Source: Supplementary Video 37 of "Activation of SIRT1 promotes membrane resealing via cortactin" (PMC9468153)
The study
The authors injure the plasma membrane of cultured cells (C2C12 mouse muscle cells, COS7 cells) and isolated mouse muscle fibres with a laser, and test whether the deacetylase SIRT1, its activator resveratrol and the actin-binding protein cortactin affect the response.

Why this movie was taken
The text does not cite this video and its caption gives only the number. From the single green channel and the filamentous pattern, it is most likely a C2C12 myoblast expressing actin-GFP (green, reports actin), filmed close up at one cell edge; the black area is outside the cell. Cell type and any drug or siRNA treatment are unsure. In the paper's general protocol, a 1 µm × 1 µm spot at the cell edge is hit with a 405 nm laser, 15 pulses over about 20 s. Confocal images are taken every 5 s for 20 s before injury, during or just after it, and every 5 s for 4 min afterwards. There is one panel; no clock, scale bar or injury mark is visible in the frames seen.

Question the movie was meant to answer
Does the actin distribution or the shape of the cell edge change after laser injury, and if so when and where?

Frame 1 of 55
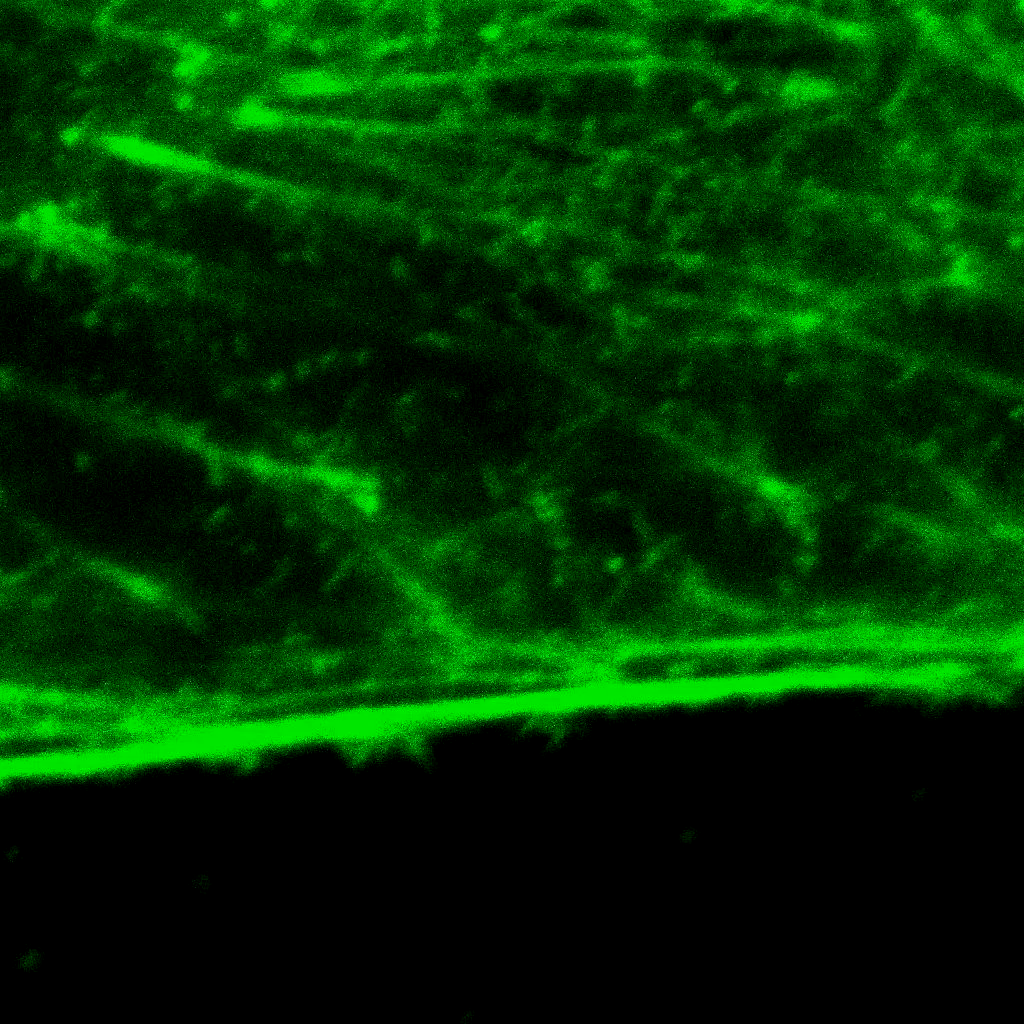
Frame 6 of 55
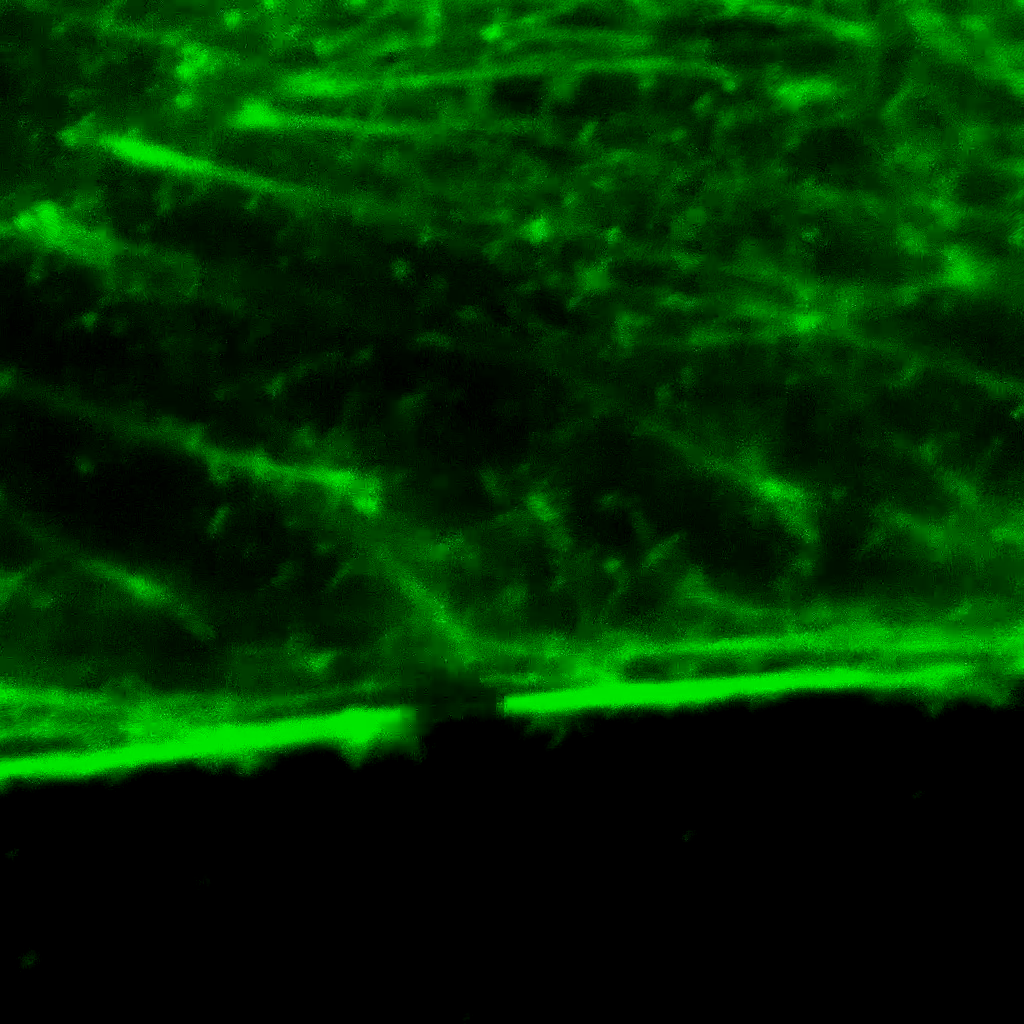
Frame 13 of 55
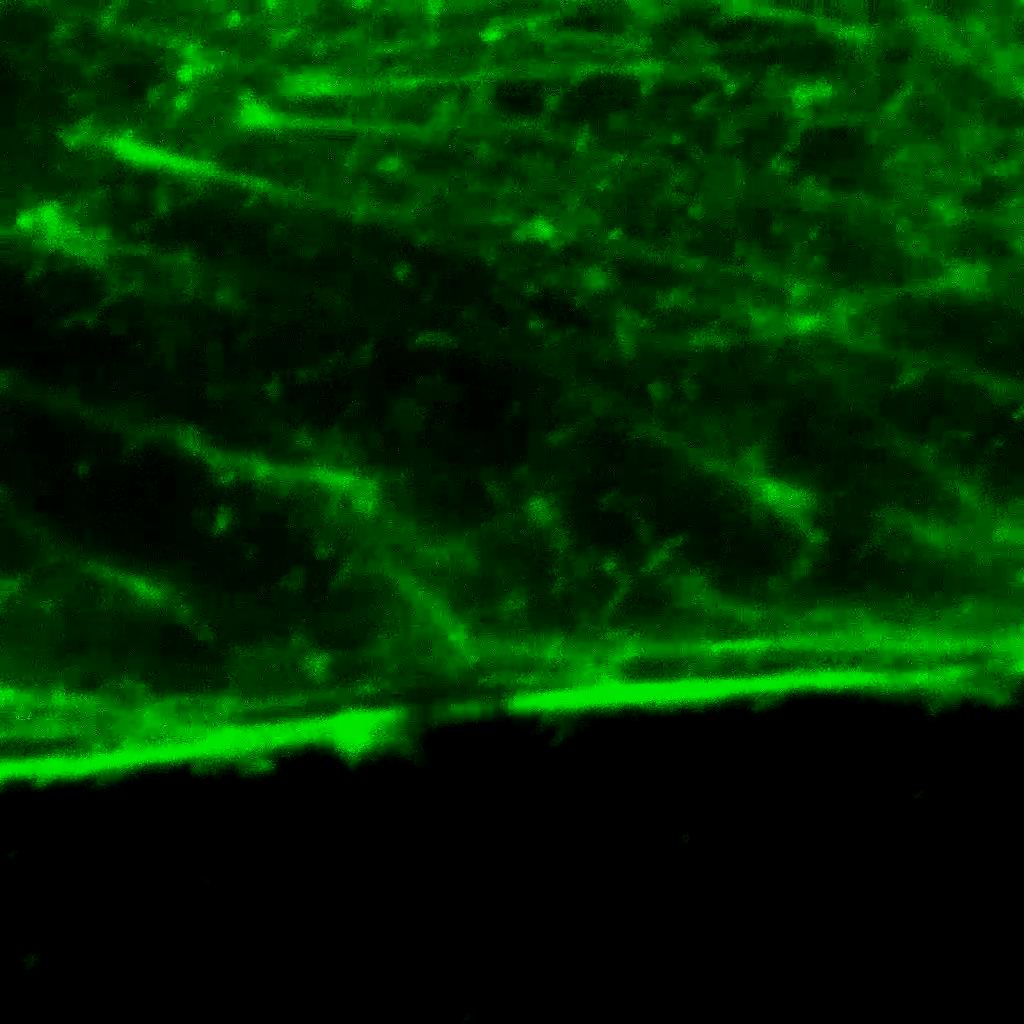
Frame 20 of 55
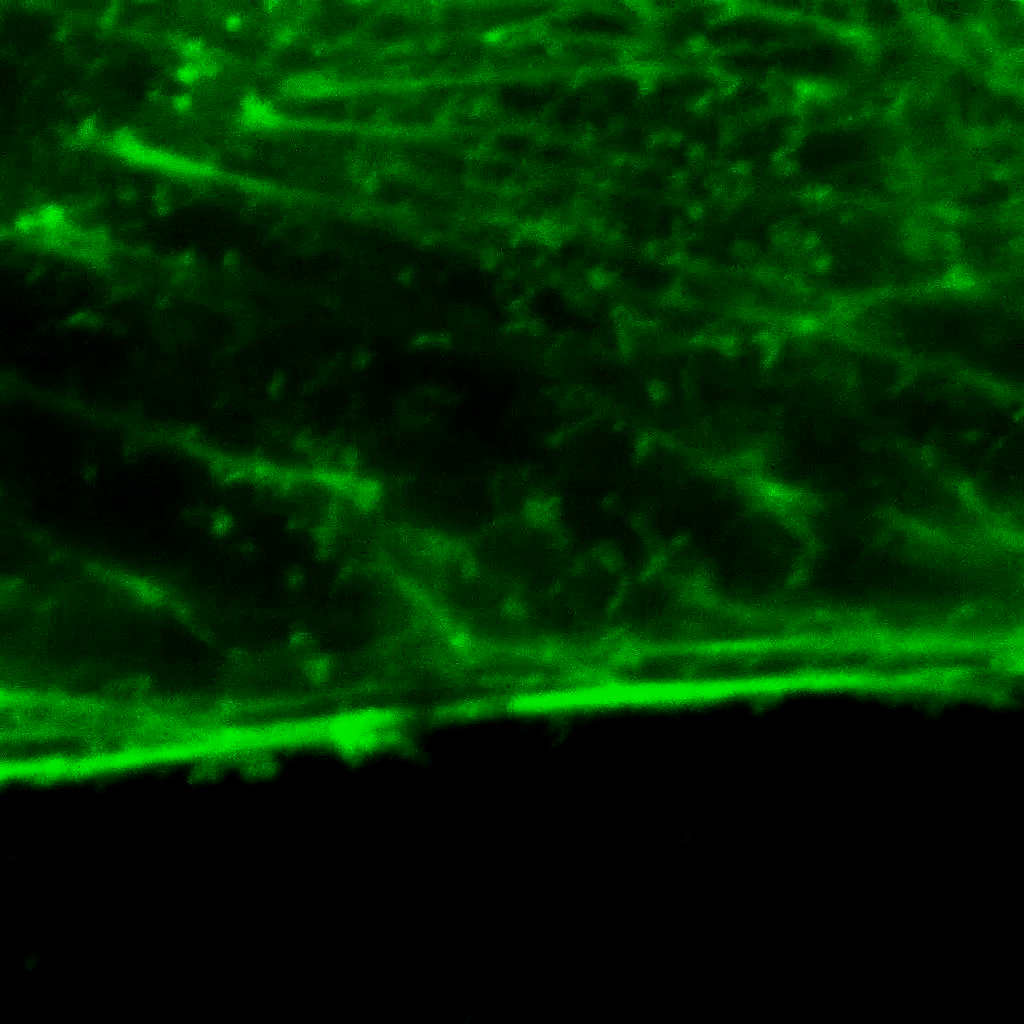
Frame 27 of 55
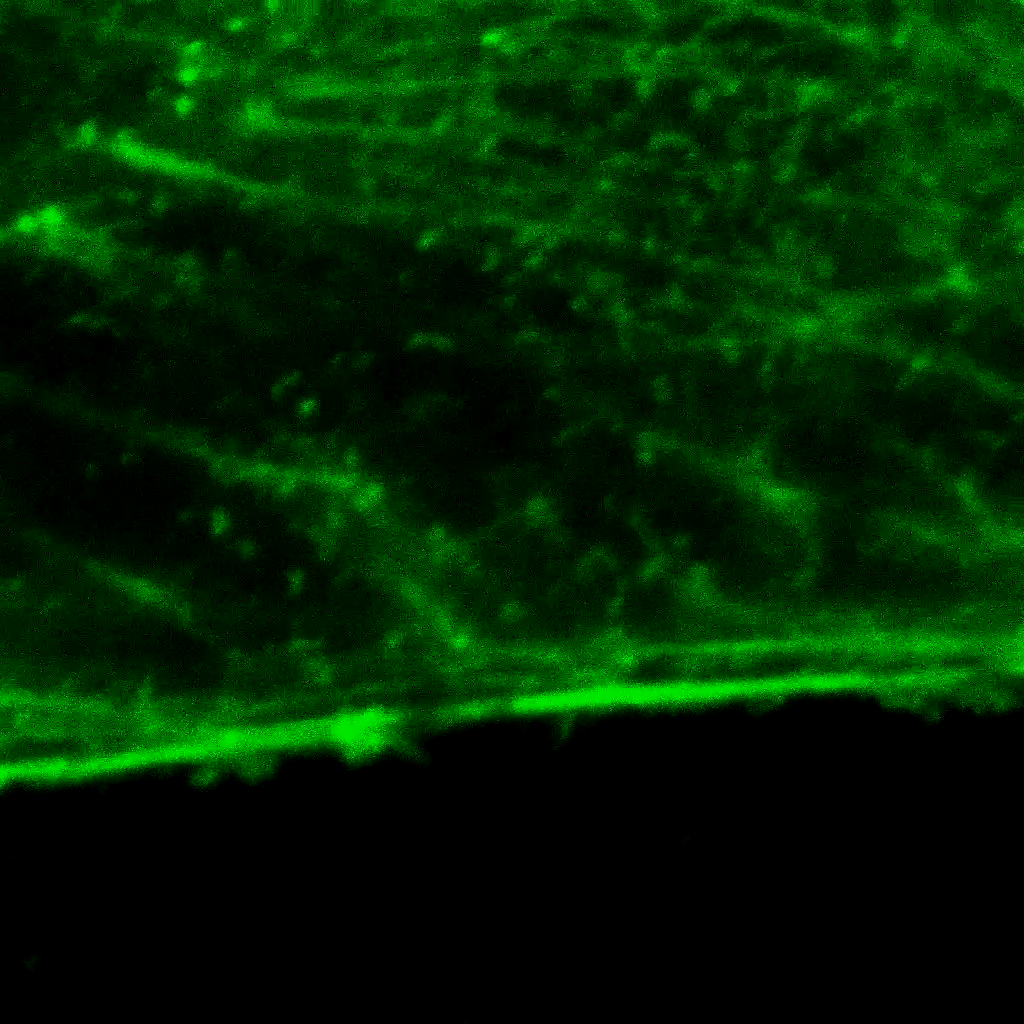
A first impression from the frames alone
An actin knot, already emerging before the gap appears, outlasts the cable it sits on. The close-ups show a slight thickening at frame 1 and a clearer bulge by frames 4-5, before the signal gap at frame 6. By frames 27-55 it is the brightest structure on this edge while the adjoining cable dims. Uniform imaging bleaching should dim both, so the knot either exchanges actin faster, gains filaments or holds more filaments than the saturated early frames reveal. The pre-gap onset is unusual: either a local contraction or adhesion node happened to sit beside the target, or irradiation began before the visible gap. A pre-existing node could also act as the anchor that prevents recoil. Wound-induced assembly is therefore not the default explanation.

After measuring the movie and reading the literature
An actin lump beside a laser wound thickens
In one muscle cell, a small lump on the edge actin cable was present, and condensing very slightly, before a laser hit beside it; it then thickened outward over the next few frames and faded less than the rest of the cable, but whether the wound caused this is untested.

What cannot be tested comes first: there is no uninjured or bleach-only control, no marker and no unsaturated data, and 0 of 4 other actin-GFP injury movies show the full pattern. What follows describes one knot in one cell.

A bright actin cable runs along the edge of a C2C12 cell. At frame 6 a steep-sided gap about 1 µm long opens, roughly the irradiated square (scale estimated from Fig. S5). Neither stump recoils much, so much of the gap may be bleaching (inference). The knot sits about 0.6 µm to the left.

The knot is real and was there before the laser. Over frames 1-5 it thickens by about 2 pixels at mid and high brightness, while 0 of 71 distant edge windows thicken. That is only 25-30 nm, and its outer outline does not grow, so I call it slight condensation. Methods, Fig. 3 and Fig. 4 place these frames before irradiation.

After a slight dip, the knot widens outward over frames 8-11: about 4-5 pixels, including the outer outline, matched by 0 of 71 distant windows. Unclipped signal beneath it goes from 111 to 149. Part is an outward shift of about 2 pixels, and the upper side loses signal, but an imperfect fit leaves about 14% gain. Against a wound cause, onset came before the gap and 2 of 74 distant windows also gained over 10% outward signal. Injury-triggered addition to an existing node is my best reading, at about one half; spontaneous edge motion is the main rival.

Later the knot fades too, but less: 85% of displayed band signal remains, against 57-77% on the rest of the uninjured edge. Clipping inflates that figure, and a larger patch of right cable also stays bright. The knot is one end of a range.

Other movies: Video 10 gains late spots at its stump ends, though its own pre-existing thickening vanished in the gap. Video 9 shows no knot. Video 18 shows a spot inside the wound instead. Under cytochalasin D, Video 11's pre-existing blob stays bright as its stump recoils, so a lump can last without normal polymerisation.

Fig. S5 shows this cell with the knot visible but undiscussed; the text notes frequent small protrusions at injury sites. PMC6636100 found uniform wound actin in HeLa cells. What remains new is small: a node beside the wound that predates it and thickens after it, once. The anchor idea has no support, since the knot-free stump does not recoil either.

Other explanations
1. Spontaneous edge dynamics unrelated to injury, about 0.3. For: onset precedes the gap; outward growth elsewhere before (2 of 74 windows at least as large) and after (2 of 74 above 1.1) the gap. Against: no distant window matches the post-gap step (0 of 71; 0 of 74).
2. Retention only (more actin hidden by clipping), about 0.08. For: clipping is real; Video 11's pre-existing blob stays bright under cytochalasin D, so lumps can last without normal polymerisation. Against: scaling late frames back by 1.5 or 1.9 predicts 1870 or 2365 early clipped pixels, about 1200 seen; best scale 1.12 knot, 1.56 left cable, but residuals are large (about 28). Unclipped pixels also rose.
3. Focus change or shift, about 0.05. For: 2-3 px outward shift; upper side loses signal. Against: outer outline (level 115) widens 4.37 px, gain above 1 after shift, neighbouring cable does not brighten.
4. Contraction of the cut cable heaping up, about 0.05. For: left stump end fades and shortens about 10 px; the Video 11 stumps recoil strongly. Against: recoil here is minimal.
5. Irradiation before frame 6, about 0.01. Methods give 20 s of images first; target loss over frames 1-5 (133 to 122) is close to the right cable's (166 to 156).
6. FM 1-43 dye at the wound, about 0.01. Methods mention it in the medium; unclear whether used with actin-GFP.

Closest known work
NEAREST, opened: PMC9468153, the source with Fig. S5. Same cell; reports actin accumulation and frequent small protrusions at the wound. Left as new: only that a node beside the wound existed and was slightly condensing before the hit, thickened after it, and faded less, in one cell.
PMC6636100, opened at passages: laser-wounded HeLa; F-actin rises uniformly over the wound with no edge enrichment in more than 37 assays. Differs: no cortical cable or pre-existing node; it gives no support for enrichment beside a wound.
Not opened, from search listings: PMC8509258 (review) and PMC9564287 (Dictyostelium), actin accumulation at wounds; PMC3749209 and PMC11118565, paxillin and zyxin at stress fibre strain or rupture sites.
Four searches showed no listed abstract on a pre-existing cable node growing beside a wound; weak evidence of absence.

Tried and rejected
Early knot-to-cable peak ratio: both clipped. Clipped area in a wide box: falls before the gap because it includes dimming cable; reported as counter-evidence. Scaling late frames back: large residuals, support only. Anchor: no recoil on either side. Early irradiation: no sign. First distant-window comparison included the knot itself, so I repeated it with the knot excluded. Video 10 right-cable box discarded: near-constant, probably the white overlay. Video 10 left spot first falls 194 to 108 (frames 1-24) and then rises to 165; right spot rises 79 to 111 and falls to 85, so the right one is weak. Frames 30-31 show a step in sharpness and brightness, probably a compression keyframe; no conclusion rests on it.

